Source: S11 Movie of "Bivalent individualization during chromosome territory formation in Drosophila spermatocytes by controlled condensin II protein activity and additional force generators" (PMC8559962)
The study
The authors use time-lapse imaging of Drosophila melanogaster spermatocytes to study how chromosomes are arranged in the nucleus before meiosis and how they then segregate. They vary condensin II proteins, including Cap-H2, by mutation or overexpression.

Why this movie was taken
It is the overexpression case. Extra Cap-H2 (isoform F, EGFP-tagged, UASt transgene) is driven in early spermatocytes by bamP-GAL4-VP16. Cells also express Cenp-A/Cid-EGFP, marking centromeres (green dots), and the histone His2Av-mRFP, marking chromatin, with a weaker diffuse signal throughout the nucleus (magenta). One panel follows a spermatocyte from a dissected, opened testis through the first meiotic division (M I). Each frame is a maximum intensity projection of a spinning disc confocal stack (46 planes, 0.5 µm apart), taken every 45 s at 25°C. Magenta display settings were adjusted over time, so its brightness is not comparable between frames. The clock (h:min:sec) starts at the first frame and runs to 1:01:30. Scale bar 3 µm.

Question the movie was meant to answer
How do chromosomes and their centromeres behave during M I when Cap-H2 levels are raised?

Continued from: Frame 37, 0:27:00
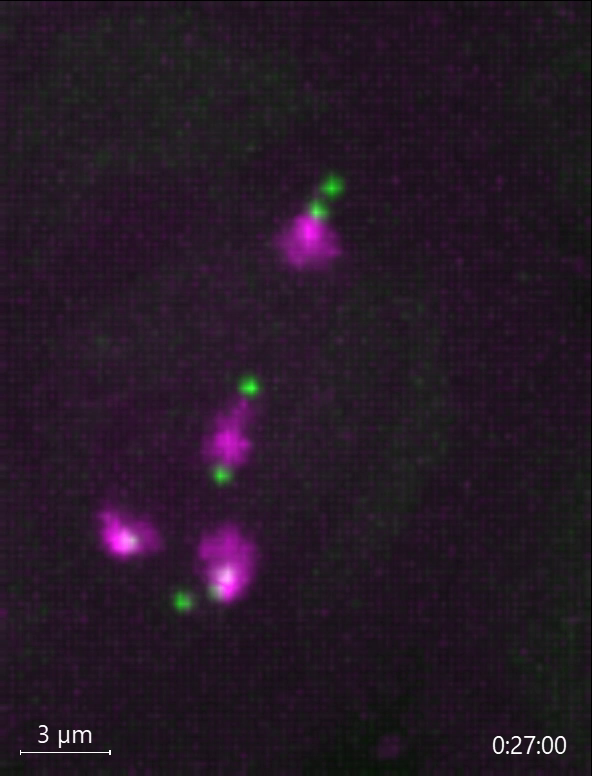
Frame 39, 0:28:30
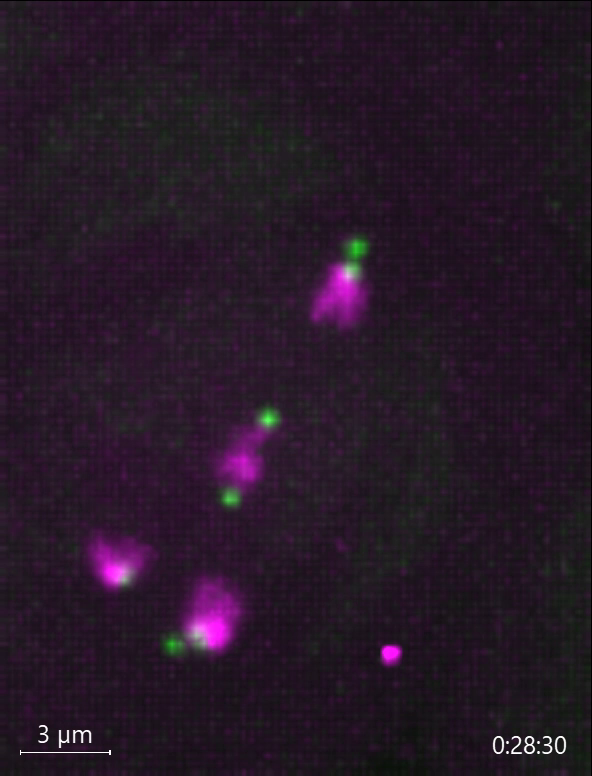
The last linked bivalent is being pulled back toward the spindle middle, which suggests that its two kinetochore fibres are still adjusting against each other. The whole array drifts downward, but relative to its neighbours the bivalent steadily gains about 1 µm on the upper homolog and leaves the lower group by about the same amount. This reverses its earlier slide, so that slide was probably one swing of a back-and-forth movement.

Its centromeres stay 2.7-3.1 µm apart, with chromatin between them. The line joining them also tilts by several degrees along with the whole array, as expected of homologs that are linked and attached to opposite poles.

The outermost centromeres remain about 14.5 µm apart, giving no sign of array lengthening or anaphase I. The separated chromosomes keep their unequal 3:5 placement. The upper homolog and left bright block now both trail V-shaped arms behind poleward centromeres, consistent with continued attachment to opposite poles.

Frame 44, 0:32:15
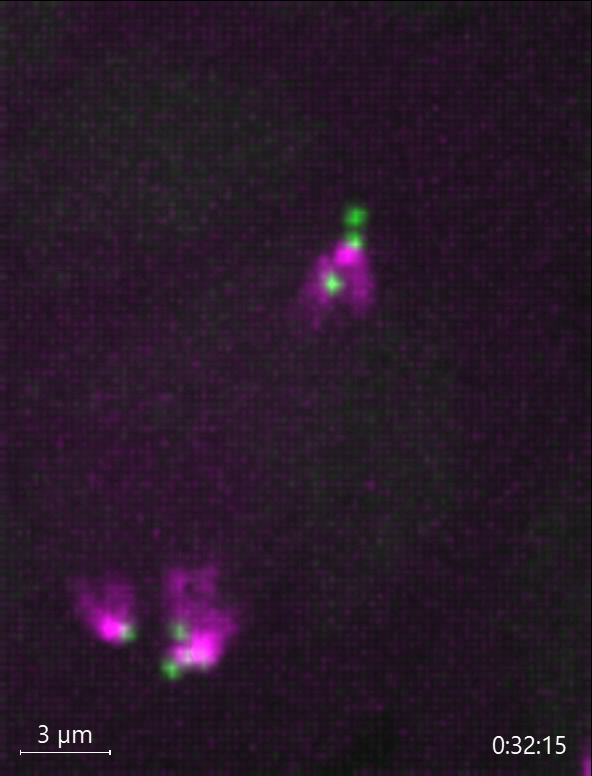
The last bivalent, probably X-Y, finally loses its homolog link, and its halves move to opposite poles. Its centromeres stretch steadily from 3 to about 4.4 µm by 0:30:00, with chromatin thinning toward each kinetochore. By 0:30:45 they are 5.5 µm apart and a chromatin gap has opened. Separation then accelerates to nearly 10 µm within 45 s and about 12.6 µm by 0:32:15, as expected once shortening kinetochore fibres no longer pull against a partner. The lower half carries roughly twice as much visible His2Av as the upper, which would suit unlike partners such as X and Y.

The outermost centromeres also spread, from about 14.5 to 16 µm, mostly after the split, hinting at spindle elongation. This is the best evidence yet for anaphase I, in which separase normally releases homolog conjunction by cleaving UNO [PMC7529252]; stretching before the split is also seen in normal cells, but mechanical failure remains possible.

The upper pole now holds three Cenp-A spots. The lower holds the rest, probably five with overlap, fulfilling the predicted 3:5 segregation. Both bright blocks stay at the lower pole. Thus the bivalent that held its link divides evenly, whereas the four unlinked large chromosomes end up one to three, so one autosomal pair is misallocated, consistent with excess Cap-H2 disrupting autosomal pairing. Sister centromeres show no separation.

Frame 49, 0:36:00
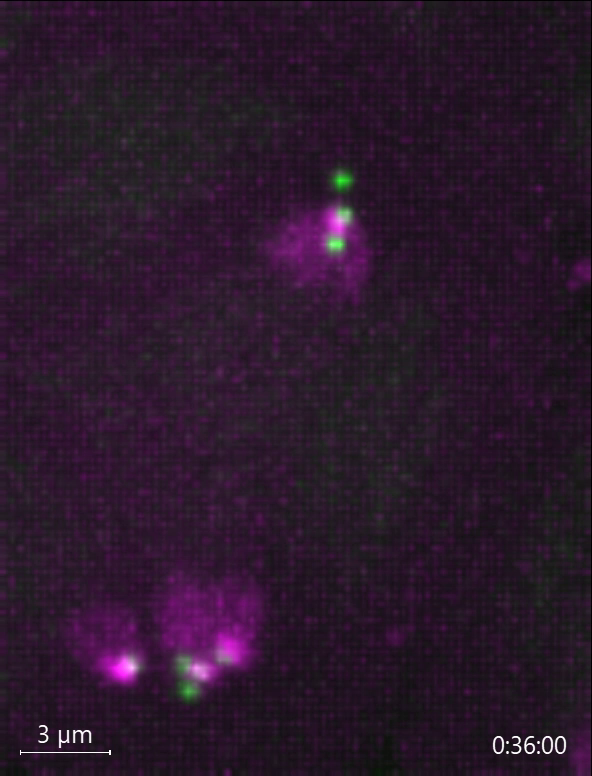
The cell has moved from late anaphase I toward telophase I: the spindle is probably elongating slowly while the chromosomes begin to decondense at the poles. The outermost centromeres separate steadily from about 16 to 17.7 µm, roughly 0.3 µm per 45 s, far slower than the burst after the last bivalent split. This sustained spread strengthens the case for spindle elongation. The late-separating homolog also closes in on its upper neighbour, from about 1.6 to 1 µm.

At both poles, the V-shaped arms blur into rounded, diffuse domains, leaving compact His2Av-rich foci by the centromeres, probably pericentromeric heterochromatin. The change in shape supports decondensation despite the adjusted display.

Five Cenp-A spots now resolve at the lower pole and three at the upper, confirming the 3:5 segregation with sisters still acting together. The left bright block rounds up separately from its polar group, so it could form its own small nucleus. No new envelope is visible with these markers.

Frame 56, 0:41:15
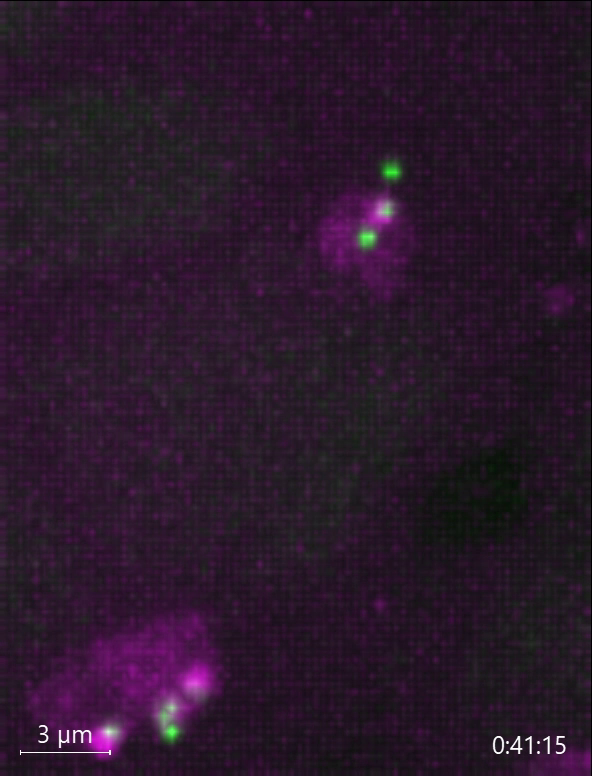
The cell is progressing through telophase I: the spindle is probably still elongating while each chromosome set decondenses into a more unified domain. The outermost centromeres spread from 17.7 to about 20 µm, mostly in the first 3 min and more slowly afterwards, so elongation may be nearing its end.

The left bright block's diffuse chromatin meets that of its polar group by about 0:37:30 and is continuous with it by 0:39:00. Its compact focus stays roughly 3.6 µm from the right block's, so the chromatin probably expanded across the gap. This weakens my suggestion of a separate small nucleus, although projection could hide one. The lower domain is clearly larger, consistent with 3:5 segregation. At the upper pole, the probable fourth-chromosome centromere remains outside the diffuse domain.

A signal-free gap also opens beside the spindle's mid-plane from about 0:39:45. It could be extracellular space beside an ingressing cytokinetic furrow, but no membrane is labelled. No extra Cenp-A spots indicate sister separation.

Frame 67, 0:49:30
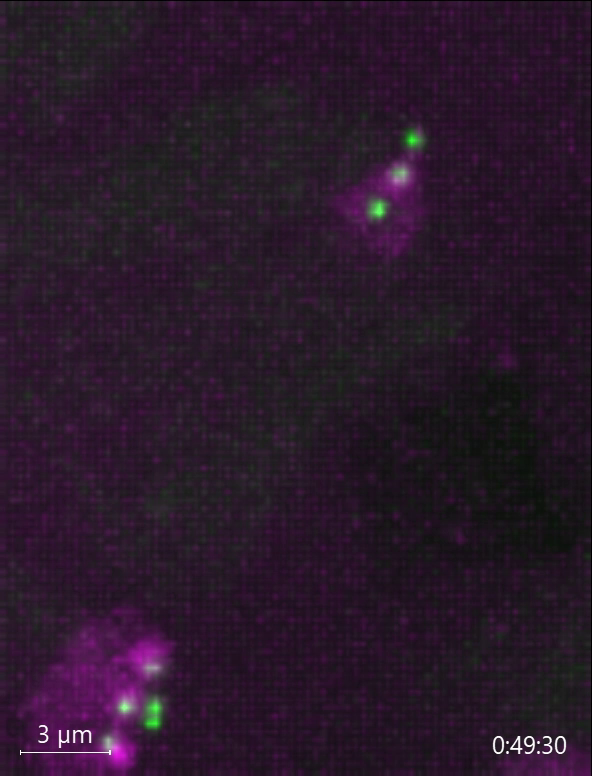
The cell remains in telophase I, and spindle elongation has largely ended. Distances between the polar Cenp-A groups fluctuate around 20-22 µm, with at most about 1 µm of net gain in 8 min, and part of that reflects the lower group turning. Its Cenp-A array swings by roughly 40° while the two His2Av-bright foci stay about 3.7 µm apart, so this chromosome set moves largely as one unit, further weakening the idea of a separate small nucleus.

The diffuse chromatin domains do not expand further, and the upper one becomes smaller and more angular, so decondensation has probably slowed. Its probable fourth-chromosome centromere still lies at or beyond the domain's edge. The signal-free gap beside the mid-plane grows to several micrometres across and extends inward, strengthening the case for an ingressing cytokinetic furrow, although no membrane or contractile-ring marker confirms it.

The 3:5 Cenp-A distribution persists. Two lower spots lie less than 0.5 µm apart, but the unchanged total gives no sign of sister separation.

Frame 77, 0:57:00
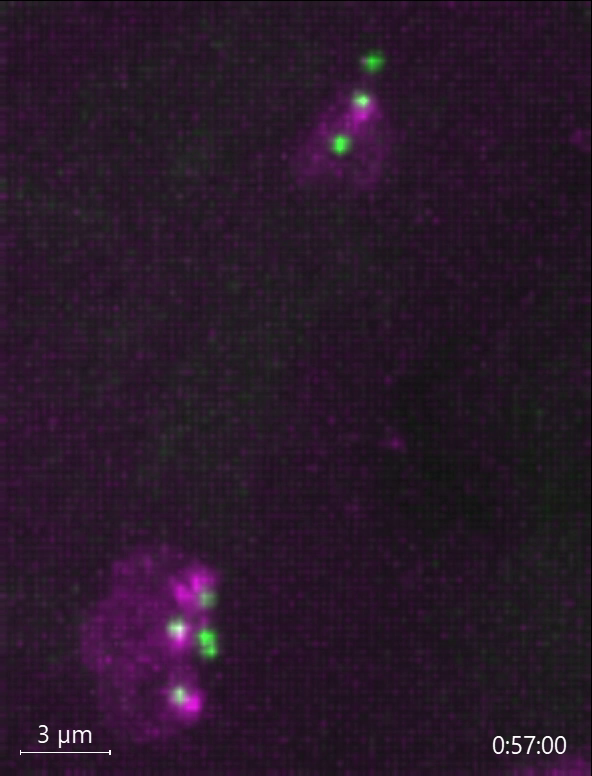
The cell is in late telophase I or early interkinesis, and the segregation error is now stable. Spindle elongation has ended: the Cenp-A groups come about 1 µm closer as the line joining them turns roughly 10°, probably from the daughters shifting or tilting. The lower chromatin now fills a rounded domain about 7 by 4.5 µm with a clear border, suggesting a single reforming nucleus, though no envelope is labelled. The upper domain covers little more than a third of that area and remains wedge-shaped, as expected if it holds one large autosome and the lower one three.

Three Cenp-A spots remain above and five below. One chromatin-poor centromere still lies outside the upper domain, and a close chromatin-poor pair sits at the lower domain's edge, probably a fourth chromosome and one half of the late-split pair; its stable spacing gives no sign of newly separating sisters.

The probable fourth chromosomes and the two halves of the probable X-Y pair have gone to opposite poles, so the imbalance comes from the large autosomes alone. The signal-free gap also shrinks and fades, weakening its reading as an advancing furrow.

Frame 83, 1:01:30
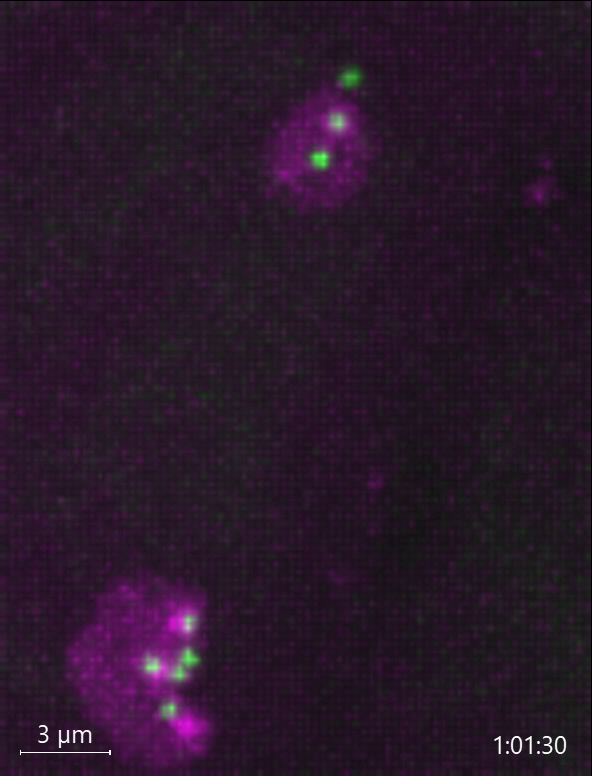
The cell ends the movie in late telophase I or early interkinesis, with the smaller chromosome set now also reforming a nucleus-like domain. The upper chromatin changes from a wedge to a rounded body and its area grows by about a third, from roughly 9 to 12-13 µm², probably as a new envelope closes and decondensation resumes. This weakens my earlier impression that decondensation there had stalled. The lower domain remains more than twice as large, at about 28 µm², as expected from extra chromosomes.

The polar Cenp-A groups come no farther apart, so spindle elongation has finished. Three spots remain above and five below. The probable fourth-chromosome centromere above still sits just beyond the chromatin edge, and the close lower pair shifts only slightly, so nothing indicates sister separation.

The outcome is a lasting 3:5 division. The upper daughter has apparently received one large autosome and the lower one three, so one lacks an autosome that the other holds in both copies, while the probable X-Y pair divided evenly. Autosomes entering the division without lasting homolog links offer a plausible route, and random segregation of univalent autosomes is reported when Cap-H2 is overexpressed [PMC9359577], but one uncontrolled cell cannot establish the cause.

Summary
In a fly spermatocyte, conjunction proteins should hold each homolog pair so that opposing kinetochore fibres bi-orient it until anaphase I. Here free His2Av leaked from the nucleus between about 0:03:00 and 0:05:15, marking nuclear envelope breakdown. By 0:09:00 four His2Av-rich foci each carried one Cenp-A spot, as expected of large autosomes without working partner links. Two large chromosomes were still joined by chromatin that thinned and broke by 0:19:30-0:20:15, and they moved to opposite poles. The other two, seen as His2Av-bright blocks, also parted but stayed with the lower group. Only one pair behaved as a lasting bivalent: its centromeres stayed about 3 µm apart from 0:13:30, then separated at about 0:30:45, probably in anaphase I. Its low His2Av content marks it as probably X-Y. The spindle apparently elongated to about 0:41:15, while both sets decondensed. By 1:01:30 two unequal nucleus-like domains held three and five Cenp-A spots, with no visible sister separation.

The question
With raised Cap-H2, the large autosomes in this cell behaved as univalents in M I, while one smaller bivalent, probably X-Y, bi-oriented and divided evenly at about 0:30:45. The four large chromosomes went one to three, giving a 3:5 centromere division that lasted to 1:01:30. Early separation need not cause missegregation, since two of them still reached opposite poles. Sister centromeres stayed together. A control spermatocyte from the same study forms three compact territories, gathers its chromosomes into a plate and sends four centromeres to each pole. Other work reports that Cap-H2 overexpression precludes autosomal pairing, so univalent autosomes segregate at random [PMC9359577]; this movie fits that, but starts too late to show when pairing failed. The identities are inferred from His2Av content, and thin threads may escape detection.

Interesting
1. The pair that kept its link is probably X-Y (link: fairly sure; identity: moderately sure). X-Y pair through rDNA repeats and carry a far stronger dot of conjunction proteins than autosomes [PMC7529252], and X-Y also outlasted autosomal pairs when the conjunction protein MNM was supplied late [PMC6538143]. X, Y and autosome FISH after filming, with tagged UNO, would test this.

2. The cell apparently entered anaphase I despite univalents, about 27 min after envelope breakdown, against about 35 min in the control movie, so there is no sign of a long delay (order: moderately sure; mechanism: unsure). Univalents in *mnm* mutants also settle near the poles before anaphase [PMC6538143], so attachment to one pole may satisfy the spindle checkpoint. Imaging Mad2 and Cyclin B with tubulin, in several cells, would tell.

3. The upper chromatin-poor centromere still sat just beyond its decondensed domain at 1:01:30. A fourth chromosome may be left outside the new nucleus, or its thin chromatin may simply escape detection (position: sure; exclusion: unsure). A nuclear envelope marker plus fourth-chromosome FISH, viewed in separate planes, would decide.

